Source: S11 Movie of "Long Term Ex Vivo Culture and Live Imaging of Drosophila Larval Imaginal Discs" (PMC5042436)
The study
The authors develop a medium for culturing Drosophila larval imaginal discs outside the animal, and use confocal live imaging to follow cell behaviour in them, including the glia of the developing eye disc.

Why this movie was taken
It is an example of manipulating a chosen cell in a cultured disc. A mid-third-instar eye disc (C135>KAEDE) is embedded in low-gelling agarose and kept at 25°C. The C135-Gal4 driver expresses KAEDE in the two carpet glia, which are giant glial cells. KAEDE is green until laser light converts it irreversibly to red; red and green together look orange or yellow. A laser is aimed at a boxed area to convert one of the two cells (405 nm in the caption, 514 nm elsewhere in the paper), with weaker repeat illumination every 4 h. Single panel, 135 frames; the clock (h:min:s) runs from 0:00:00 to 17:43:55, on average about 8 min per frame. The printed scale bar is 20 µm (the caption says 50 µm).

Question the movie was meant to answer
Where is the converted label seen over time, and how do the areas covered by the two carpet glia relate to each other?

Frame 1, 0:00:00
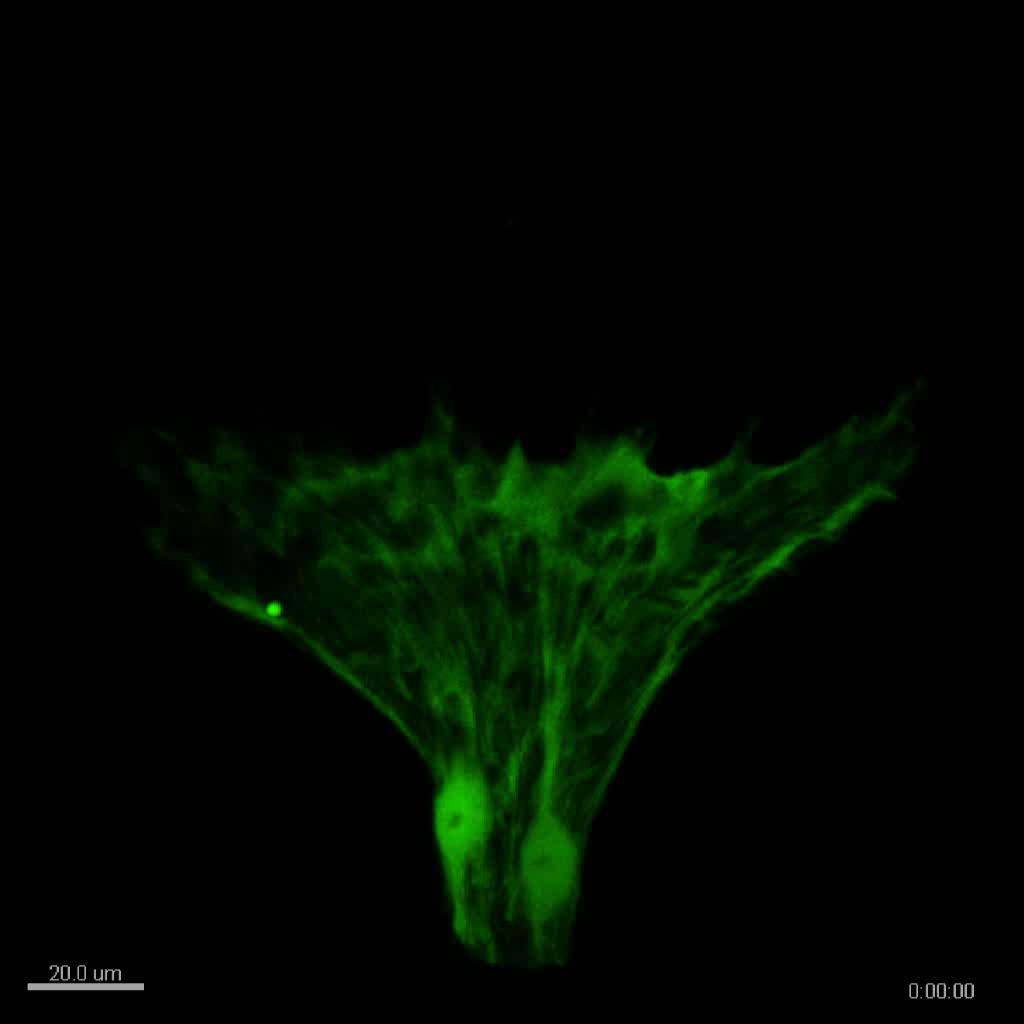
Two carpet glia spread as very large, thin sheets over the basal surface of the eye disc, where photoreceptor axons gather on their way through the optic stalk to the brain. From other work, these are polyploid subperineurial glia, one covering each half of the disc. Smaller perineurial glia migrate on both faces of the sheet, and only those on the axon side become wrapping glia (PMC7595039). Ablating the carpet cells lets the small glia migrate too far forward, and disturbing them makes the later blood-eye barrier leak (PMC6449730).

Here both cells express unconverted KAEDE, which fills their cytoplasm. Their two swollen cell bodies sit side by side at the narrow end, toward the optic stalk, each with a small dim spot that is probably the nucleolus in a KAEDE-filled nucleus. From there the sheets fan out to a broad front with pointed protrusions, which suggests an active edge, though one frame cannot show movement. Streaks running from the bodies toward the front are probably thicker cytoplasmic ridges or cytoskeleton-aligned tracts; dim patches near the front could be very thin membrane or true gaps.

Because both cells carry the same label, I cannot tell where one ends and the other begins. Converting KAEDE in one cell should reveal its whole territory as the protein diffuses, and whether the two sheets abut, overlap or exchange cytoplasm.

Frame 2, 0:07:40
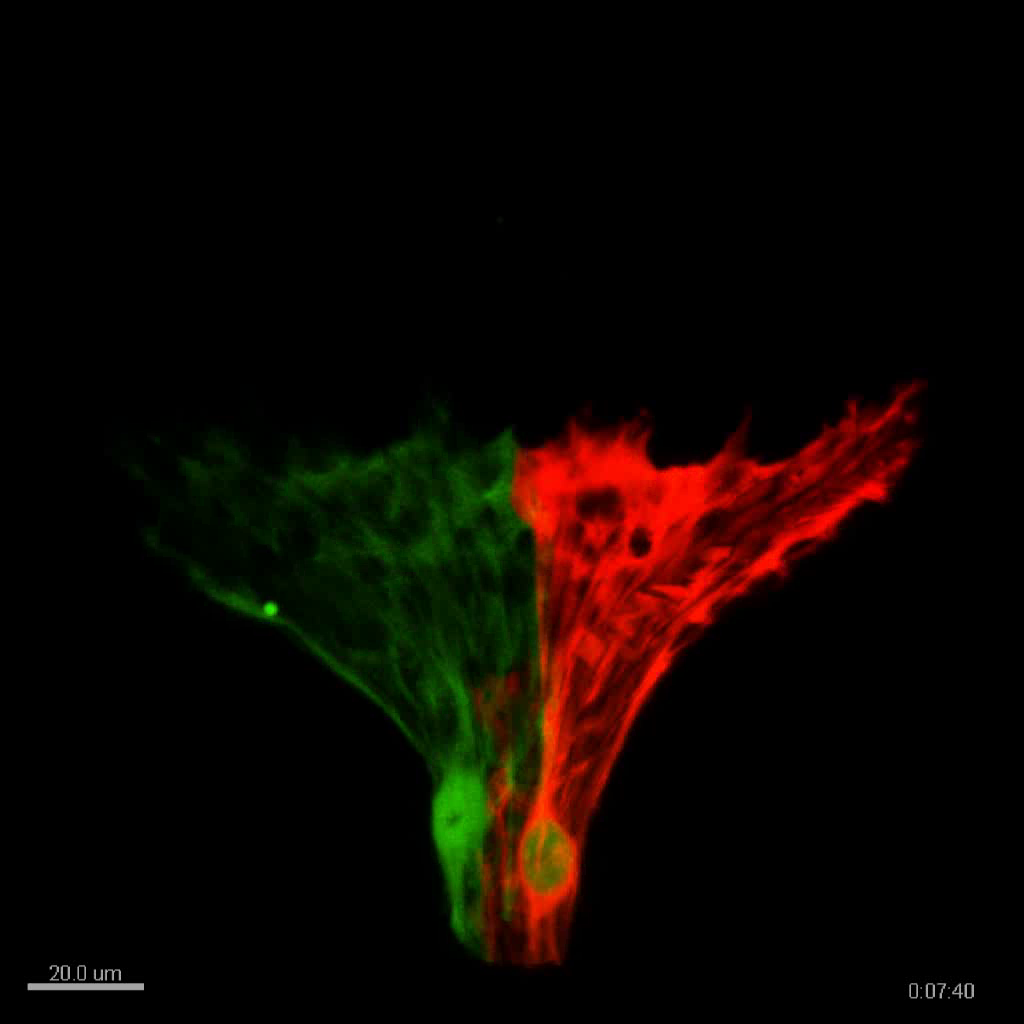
Converted KAEDE now fills one carpet cell, from its stalk end to the tips of its front protrusions, revealing that cell's own territory. Its nucleus still holds mostly unconverted KAEDE inside a ring of converted cytoplasm. The laser therefore probably struck the sheet rather than the nucleus, and converted protein spread through the cytoplasm within minutes; KAEDE is a tetramer, likely too large to enter the nucleus quickly.

The neighbour's cell body and broad sheet remain essentially unconverted, which argues against free cytoplasmic exchange. Toward the front the two sheets meet at a sharp midline border, with at most a narrow strip of mixed signal. Nearer the stalk, fainter converted label reaches between the two cell bodies and mixes with unconverted label, probably because the converted cell extends under or over its neighbour, though stray conversion is possible.

Some dark patches persist within the brightly labelled sheet, favouring holes or extremely thin areas. The overall outline barely changed, so label redistribution, not cell spreading, dominates this interval.

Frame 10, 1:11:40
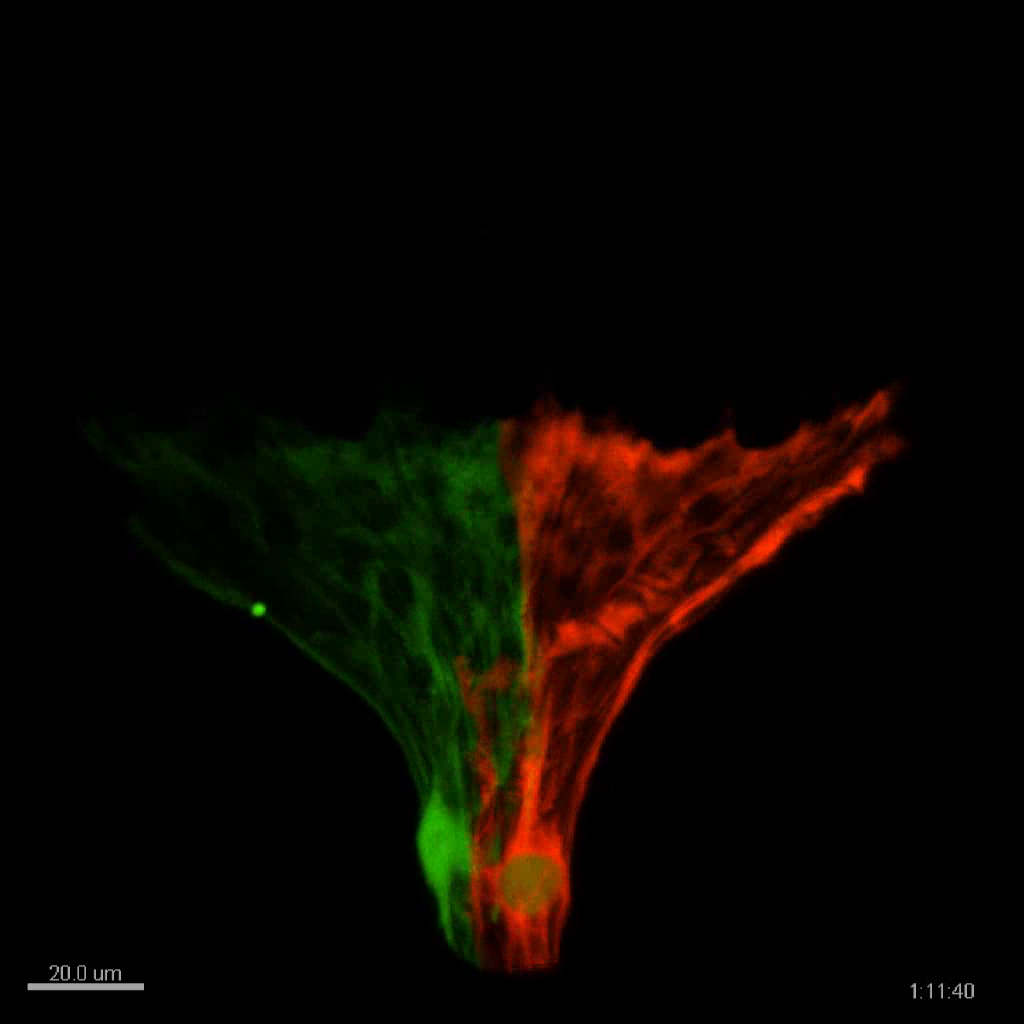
The converted KAEDE stays within its own cell for the whole hour: the neighbour's cell body and sheet remain unconverted, and the midline border toward the front holds. The tongue of converted label near the stalk also persists with a clear leading margin. Stray conversion in the neighbour should have spread through that cell within minutes, so the tongue is more likely an extension of the converted cell over or under its neighbour.

In the converted cell, the nucleus shifts toward a mixed signal, which fits slow entry of converted protein. Its cytoplasm dims and takes on slightly more unconverted signal, probably from bleaching plus new Gal4-driven KAEDE.

The sheet itself remodels. Dark patches fade or change position, so they are not fixed gaps. Scattered bright folds gather into a transverse band, front spikes shorten and the outer tip pulls back a few micrometres. Both cell bodies shift slightly stalkward. Cytoskeletal contraction could drive this, as could bending of the cultured disc.

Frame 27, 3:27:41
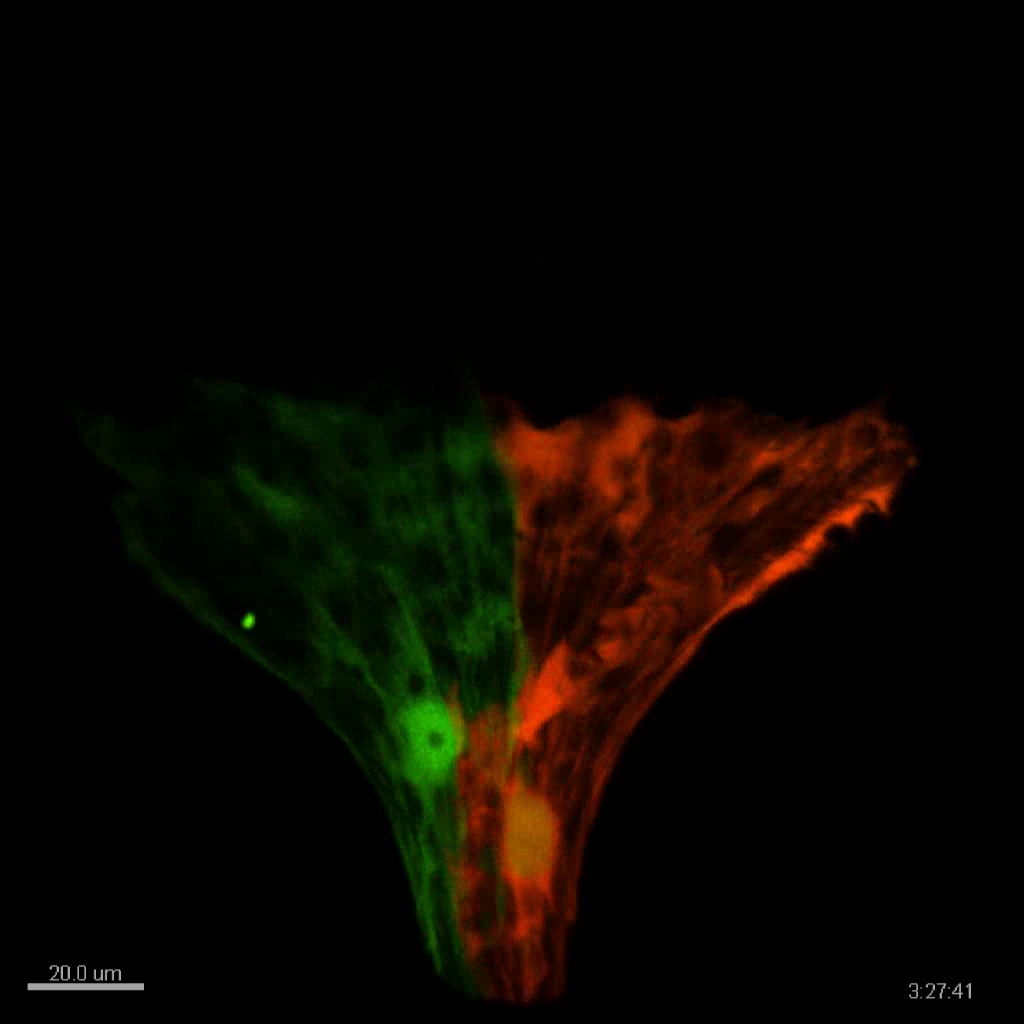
The unconverted carpet cell moves its nucleus toward the front inside a sheet that largely stays put. Its cell body first slides another 4–5 µm stalkward and narrows, then turns at about 2 h and travels roughly 23 µm in 90 min, rounding up so the nucleolus shows. The converted cell's nucleus moves only about 7 µm the same way, mostly before 3 h. Microtubule motors or actomyosin probably drive this.

Meanwhile the converted cell's bright folds loop and reshape, and the end of the band nearest the midline slides about 15 µm stalkward. The tongue's margin also retreats several micrometres. These opposing movements make disc bending an insufficient explanation. Because the band lines up with the tongue's margin, both may be the ruffling edge of a second, overlapping layer of this cell.

The front edge fills in between spikes, so it is advancing locally. The midline border holds and the neighbour stays unconverted, so each cell remodels without trading territory or cytoplasm. The converted cell's nucleus gains more converted KAEDE, supporting slow entry.

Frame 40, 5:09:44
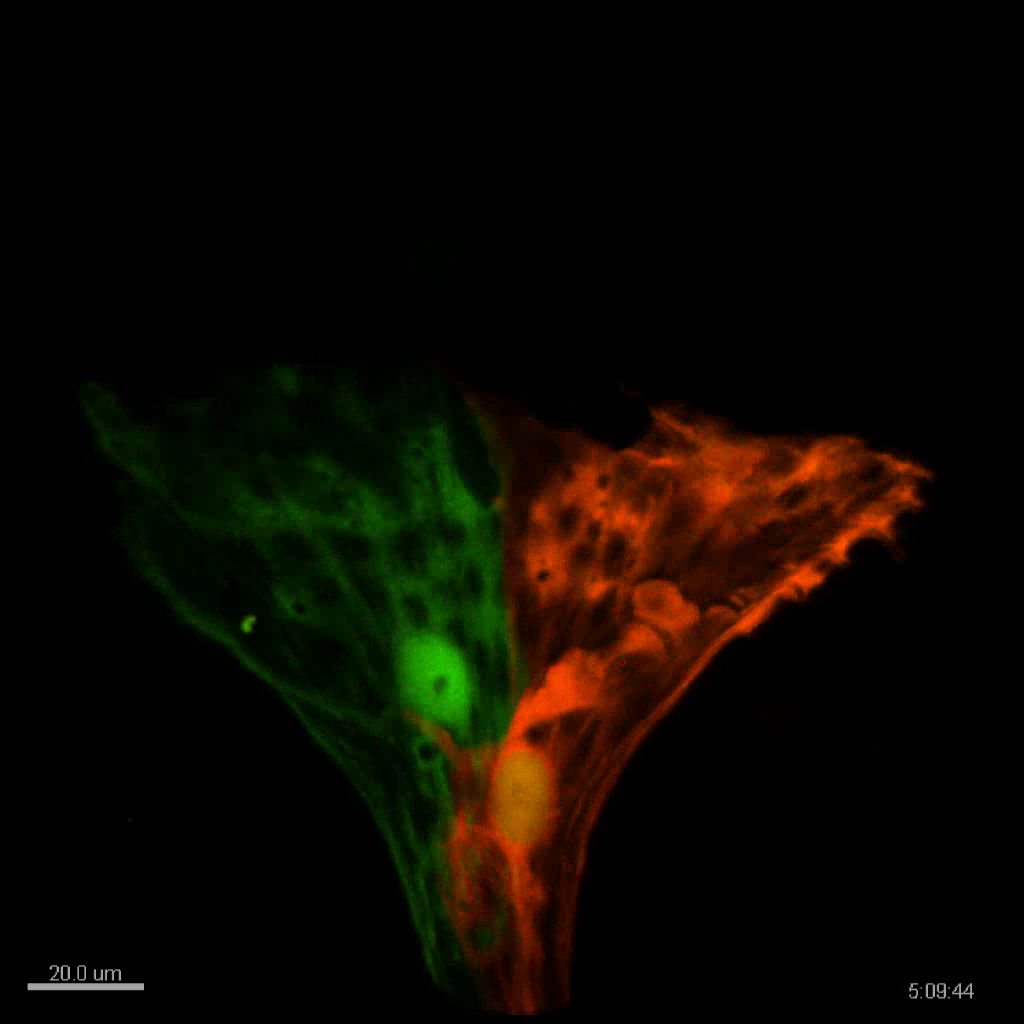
Both carpet cells keep moving their nuclei toward the front within sheets whose overall territories hold. The unconverted cell's nucleus advances about 10 µm, while the converted cell's moves about 7 µm, mostly after 4:13.

The converted cell's band of folds rounds into lobes with scalloped, frontward-facing edges, and now runs almost continuously into the tongue's leading margin. This strengthens the idea that both are the active edge of one overlapping layer, probably driven by actin. The tongue's midline margin retreats a few micrometres, yet a thin converted spike now reaches behind the neighbour's nucleus.

Near the midline front, the converted cell's thick cytoplasm withdraws stalkward and becomes a net around dark spots; its edge recedes locally. Some small, round spots persist for over an hour, suggesting vacuoles or places where underlying cells indent the sheet. The neighbour also opens a lasting dark area beside the border, yet remains unconverted. The converted cell's brightening after 4 h fits the scheduled repeat illumination, not necessarily biology.

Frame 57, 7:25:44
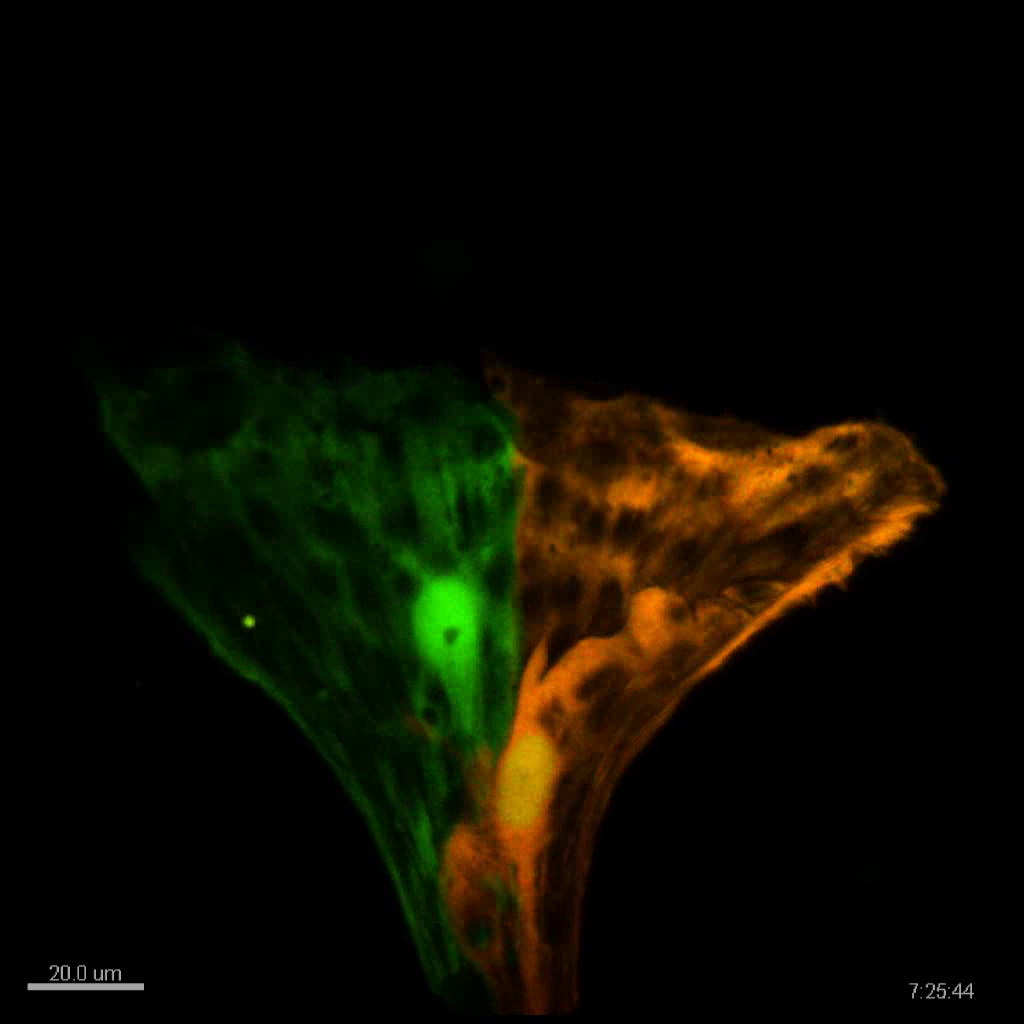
The converted carpet cell's cytoplasm gains unconverted signal evenly throughout. New Gal4-driven KAEDE plus gradual loss of converted protein probably explains this. Leakage from the neighbour is unlikely, since that cell shows no sign of receiving converted protein in return.

The neighbour's nucleus travels another 10 µm toward the front, trailing a strand of cytoplasm, while the converted cell's moves only about 2 µm, so the two positioning systems work independently.

The converted cell fills the notch in its front edge with a thin sheet, and its spiky outer tip becomes a broad, rounded lobe, suggesting a shift from spikes toward lamella-like spreading. The midline border stays sharp but, near the front, bends several micrometres toward the converted cell.

The lobed band smooths into a ridge and, from about 6:20, grows a pointed projection along the midline. Meanwhile the tongue behind the neighbour's nucleus thins to faint remnants. These separate behaviours weaken my idea of one continuous overlapping edge; the ridge may instead be thick cytoplasm extending from the cell body.

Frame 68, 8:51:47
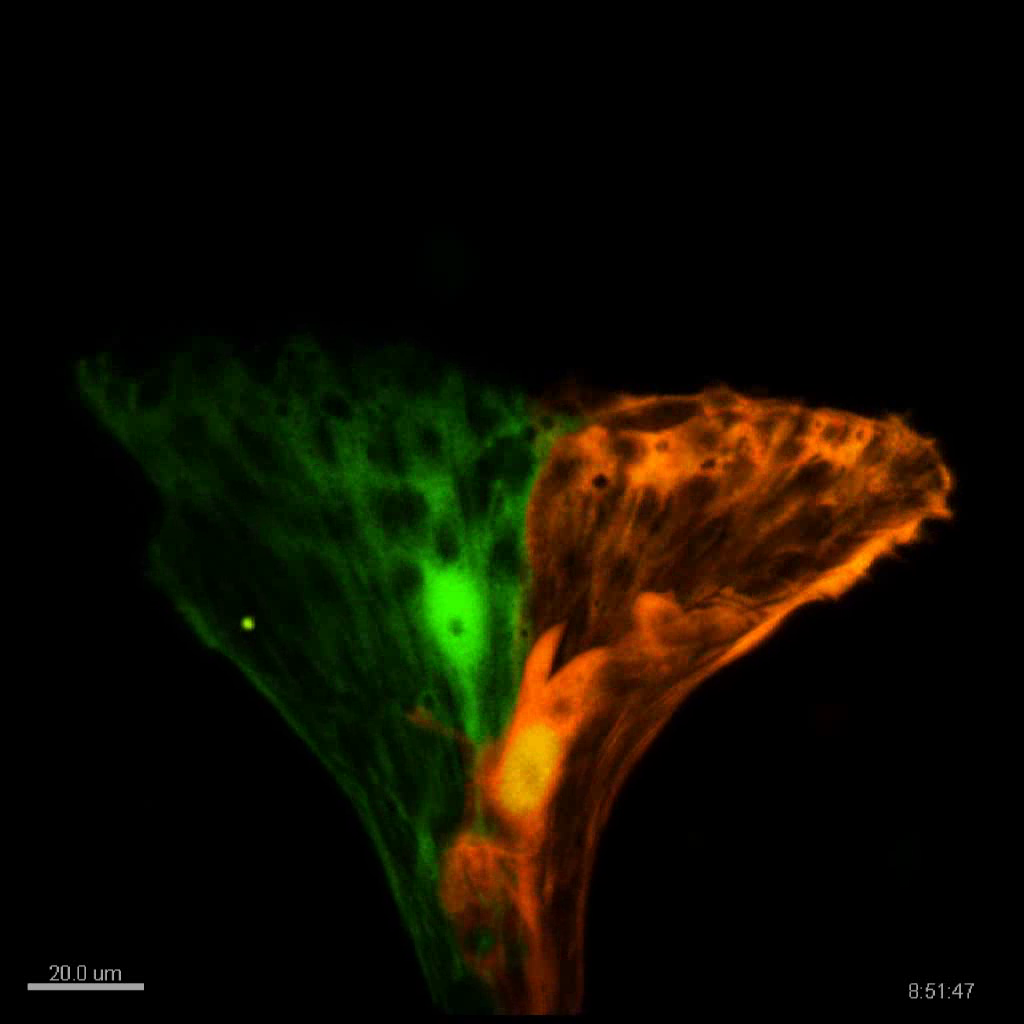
The converted carpet cell receives another dose of converted KAEDE between 7:58 and 8:04, the second scheduled repeat after the one just past 4 h. Its cytoplasm shifts toward converted signal throughout its sheet, including the stalk-side lobe and the thin strand behind the neighbour's nucleus, so these parts are probably continuous with it. The neighbour's signal barely changes. The converted cell's nucleus remains more mixed than its cytoplasm, again fitting slow entry.

After 8:20, the two cells do exchange ground near the front: the converted cell's corner withdraws and the neighbour pushes across the old midline, by about 4 µm behind the corner and up to 9 µm at the edge itself. Faint converted and mixed signal there suggests thin overlap during replacement, perhaps contact-guided protrusion and retraction.

Both nuclei nearly stop, advancing only about 2 µm. The ridge thins before its outer lobe, while the midline projection broadens and lengthens, supporting thick cytoplasm drawn out from the cell body. Round dark spots near the front enlarge, flatten or vanish, suggesting transient thinning or indentation.

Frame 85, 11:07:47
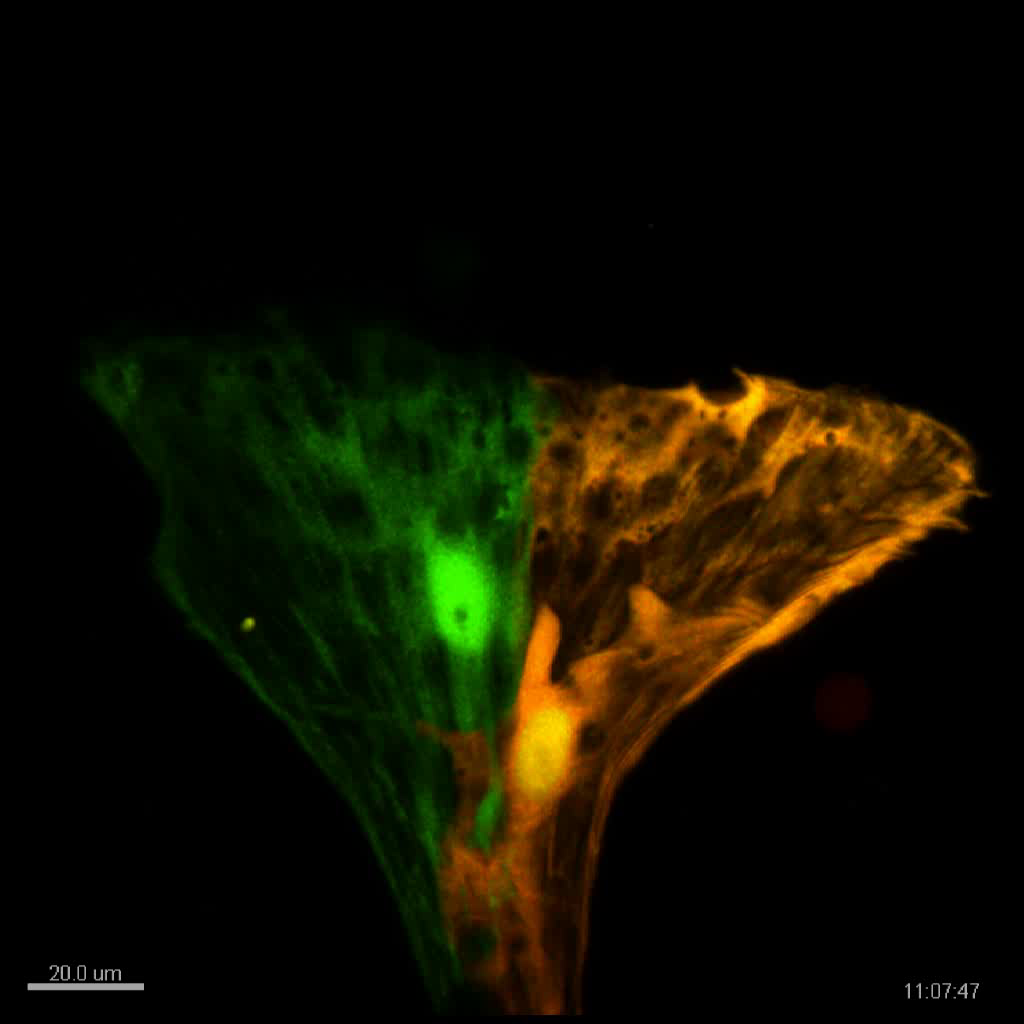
The two carpet cells renegotiate their border: the converted cell begins to refill the front corner it had lost, mostly after 10:19. At first it sends in only a thin sheet, under or over which faint unconverted signal persists, so the two edges probably overlap there. By 11:07 the border near the front still lies about 4–6 µm inside the converted cell's former ground, so recovery is partial. A local balance of protrusion and retraction at the contact could explain this. Converted label still does not fill the neighbour.

Behind the neighbour's nucleus, the converted strand widens into a thin sheet while an unconverted streak brightens and lengthens alongside it. The cells probably interleave or overlap here, with this region actively remodelling.

In the converted cell, front cytoplasm gathers into oblique cords and a net around dark patches. At its front edge a thick-rimmed notch opens within about 8 min at 10:27, partly fills by 10:51, then deepens again by 11:07, suggesting repeated local contraction or a thin area opening to the edge. Meanwhile its outer tip extends about 3 µm and regrows spikes. Both nuclei creep frontward, the converted cell's about 4 µm, and its cytoplasm again gains unconverted signal, consistent with continued KAEDE synthesis.

